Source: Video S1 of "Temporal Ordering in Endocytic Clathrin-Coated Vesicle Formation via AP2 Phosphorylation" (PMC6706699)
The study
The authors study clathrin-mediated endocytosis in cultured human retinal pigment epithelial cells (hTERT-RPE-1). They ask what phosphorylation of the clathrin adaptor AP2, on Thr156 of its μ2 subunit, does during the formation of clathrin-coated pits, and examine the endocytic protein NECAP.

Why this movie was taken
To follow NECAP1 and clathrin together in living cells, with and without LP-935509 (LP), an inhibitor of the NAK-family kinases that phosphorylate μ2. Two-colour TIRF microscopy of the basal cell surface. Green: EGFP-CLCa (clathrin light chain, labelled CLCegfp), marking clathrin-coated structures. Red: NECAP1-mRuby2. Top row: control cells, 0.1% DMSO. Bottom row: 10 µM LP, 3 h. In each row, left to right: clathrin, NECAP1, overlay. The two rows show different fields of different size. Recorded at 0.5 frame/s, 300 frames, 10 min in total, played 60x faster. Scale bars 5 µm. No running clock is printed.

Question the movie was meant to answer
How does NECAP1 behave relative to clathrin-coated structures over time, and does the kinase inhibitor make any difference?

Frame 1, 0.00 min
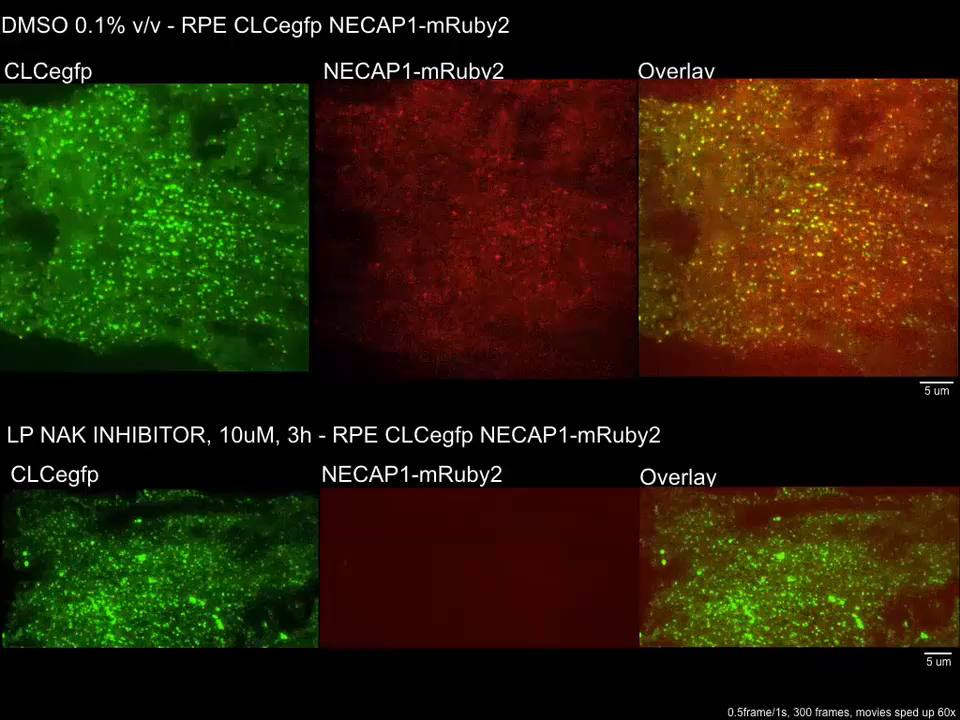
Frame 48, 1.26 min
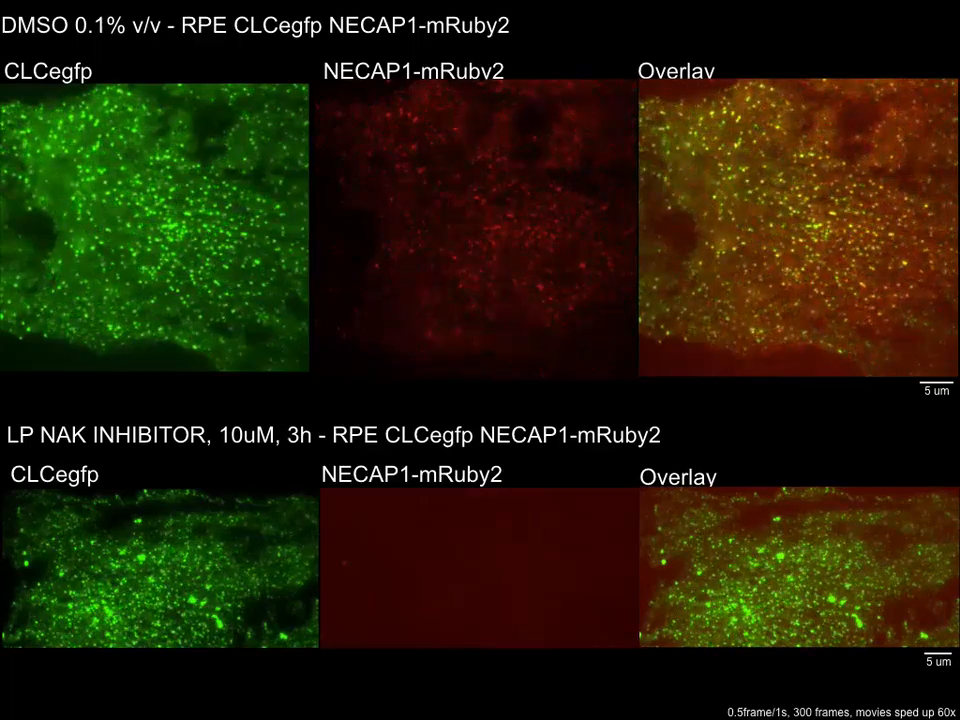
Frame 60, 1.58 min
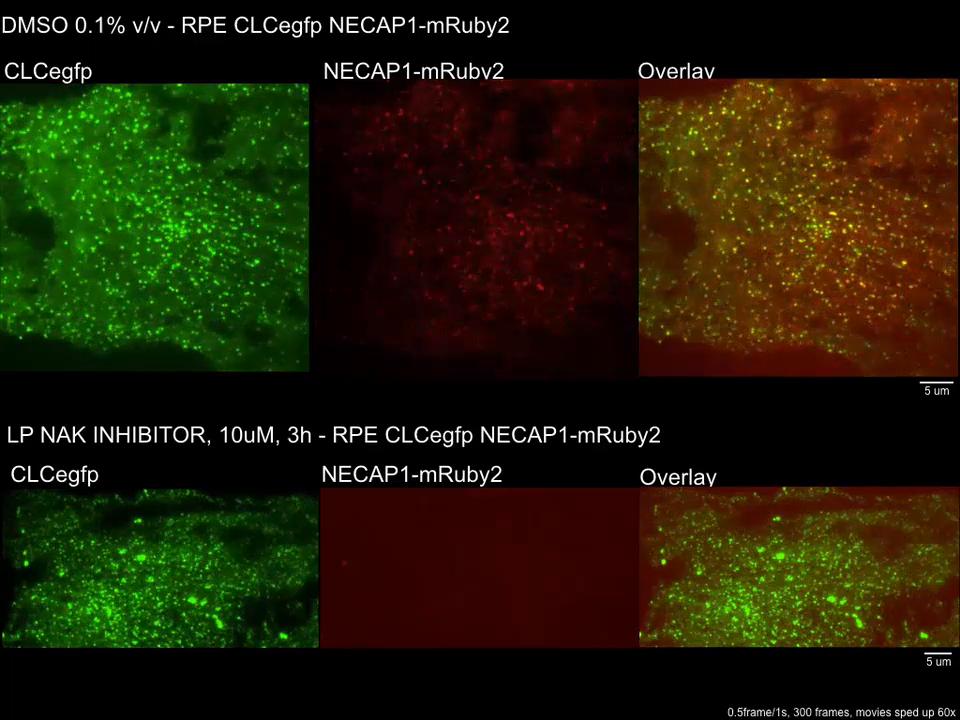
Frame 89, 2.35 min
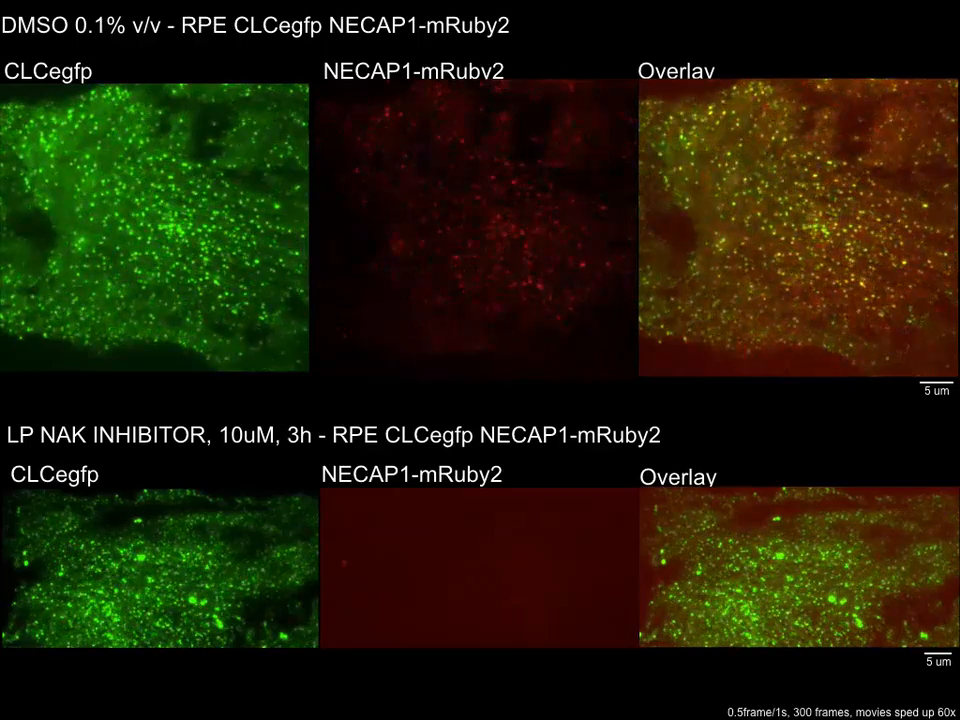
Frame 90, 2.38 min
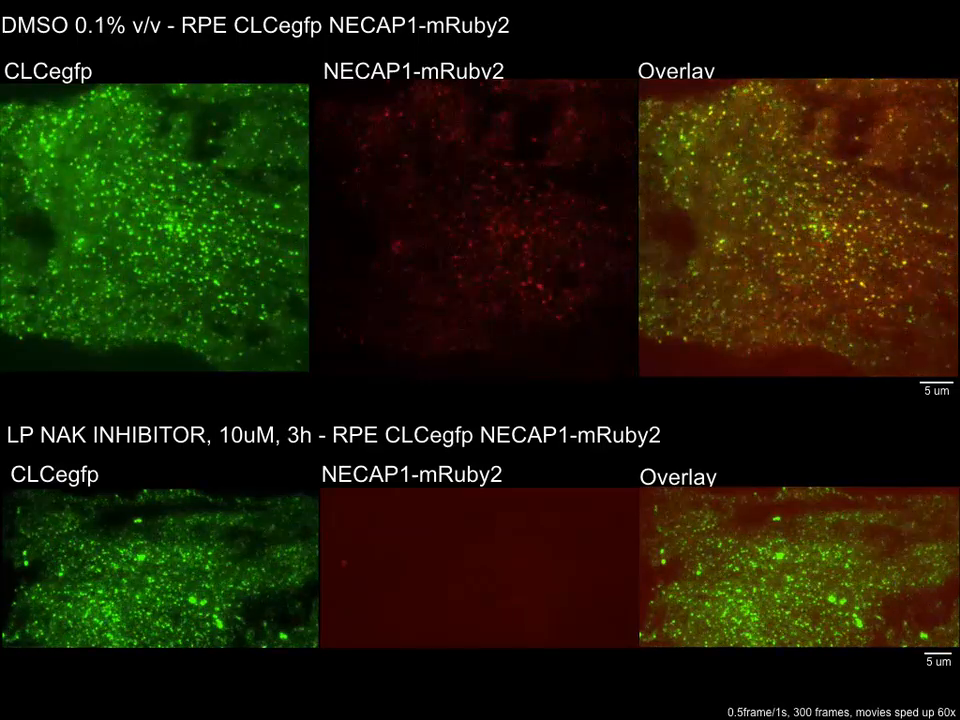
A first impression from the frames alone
NECAP1 is not detectable at any class of coat under NAK inhibition, although clathrin coats remain abundant. Frames: the control cell shows NECAP1 puncta on clathrin throughout the first pass. The LP-treated cell shows none on its coats, whether static patches or small spots that come and go. Established: NECAPs bind phosphorylated AP2 in vitro and hardly bind a T156A mutant (PMC5785209). Inference: phosphorylated mu2 may gate NECAP1 entry at every coat stage, so clathrin assembly and NECAP1 recruitment can be uncoupled. Absence from short-lived coats argues against the loss being specific to plaques.

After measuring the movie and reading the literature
Kinase inhibitor dims NECAP1; total loss is overstated
In the one drug-treated cell shown, essentially none of its clathrin coats carries visible NECAP1, but that panel is displayed differently and compressed enough to hide weak spots, and the paper already reports that about a third of coats keep some NECAP1 under the drug.

What cannot be tested comes first: there are no raw or matched-display data, no proof that the imaged inhibitor-treated (LP) cell expresses NECAP1-mRuby2, and one cell per condition. The film repeats from frame 225, so it holds one pass.

NECAP1 joins clathrin-coated pits by binding AP2. The question is whether it does so when the kinases that phosphorylate mu2-T156 are blocked. In the LP cell 0 of 1000 clathrin tracks show red above 2 grey levels, at any duration from under 20 s to over 400 s; in the control 1369 of 2835 do. Detections frame by frame agree. The same test therefore finds NECAP1 where it can be seen. One exception lies outside the counted strip: a red object on one of the 15 brightest patches. An equally isolated bright neighbour has none, which argues against bleed-through, but what the object is cannot be told.

The blank is weaker evidence than the count suggests. The LP red panel sits on a floor of 46 even outside the cell, against 7 or less in the control. Red inside the LP cell is about 10 above that floor and does not bleach, while the control fades from 91 to 22. Compression matters too. Real control puncta pasted at quarter strength into an LP-like panel were essentially erased on re-encoding; at half strength they were lost at one setting and about a third remained at the other; full strength survived. The movie speaks against control-level NECAP1 at matched display. It does not exclude a halving.

The source paper settles the direction. LP cuts NECAP1-positive pits from 65% to 31% and NECAP1 level by about half; the kinase-site mutant gives 27%. Negative pits occur in every lifetime cohort, and a persistent structure without NECAP1 is plotted. So the first reader was right that the loss is not confined to plaques, but wrong to take it as complete: the brightest pits keep NECAP1 in roughly a third of cases. A possible route for the remainder is that full-length NECAP1 still binds unphosphorylated AP2 when the alpha appendage is present; related work proposes another contact to open, unphosphorylated AP2. Clathrin and AP2 staying together under LP is also reported.

Judgement. Seen: no detectable NECAP1 on counted coats of one LP cell. Shown by the paper: phosphorylation promotes recruitment. Inferred, about 80%: real reduction exaggerated by display, expression and compression. Strict gating at every coat is unlikely, about 7%. The finding is already in the source paper and of low interest.

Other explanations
R1. The imaged LP cell expressed little NECAP1-mRuby2, or was displayed over a much wider range. For: in-cell red only about 10 above floor, no bleaching against about 75% loss in control. Against: paper states identical acquisition and a selected low-expression population; displacement from membrane also lowers TIRF signal. About 45% as a contributor; overlaps with the best explanation.
R2. Complete gating, NECAP1 excluded from every coat under LP. For: 0 of 1000 tracks at any span; fixed LP image in Fig 4H looks blank. Against: 31% of pits positive in the paper (Fig 5D, E); brightest LP pits positive in roughly a third of cases (Fig S4H, read off plot); full-length NECAP1 binds unphosphorylated AP2 carrying the alpha appendage (Fig S4D legend). About 7%.
R3. Loss specific to plaques or persistent structures. Against: 0 of 532 LP tracks under 80 s positive here; negative LP cohorts span 10-20 s to 100-120 s in Fig 5F. Under 3%, subject to the same display limit.
R4. Misregistration. Against: four offsets agree and the mean of the whole pass shows a single object. About 3%.

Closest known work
Nearest: PMC6706699 (source paper, passages and figures opened): same cells, drug, probes and direction; it reports reduced rather than absent recruitment. Nothing is left as new beyond this one cell looking more extreme than the reported average. PMC5785209 (passages opened): NECAPs bind open or phosphorylated AP2 cores, very little with T156A; T160A worms have less NCAP-1 at the nerve ring; residual localisation via AP2 appendages considered; no NAK inhibitor or coat-by-coat imaging in passages read. PMC6739873 (passages opened): proposes NECAP-Ex also recognises open unphosphorylated AP2. PMC9054013 (passages opened): NECAP Ex and FCHO predicted to share a beta2 site; not about LP. PMC3794858 (abstract only): NECAP1 binds alpha-ear through WxxF.

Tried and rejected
Green-panel to red-panel mapping in the control was poor (correlation 0.27), so overlay-to-red mapping was used (0.54). Random null that could fall on coats replaced by off-coat points. Plaque-only loss rejected. Bleaching as cause rejected: LP is blank from frame 1. mmc6: its NECAP-siRNA SNX9 panel is also flat-looking, but a different protein and treatment, not counted. Four scripts failed or returned nothing and are not used.

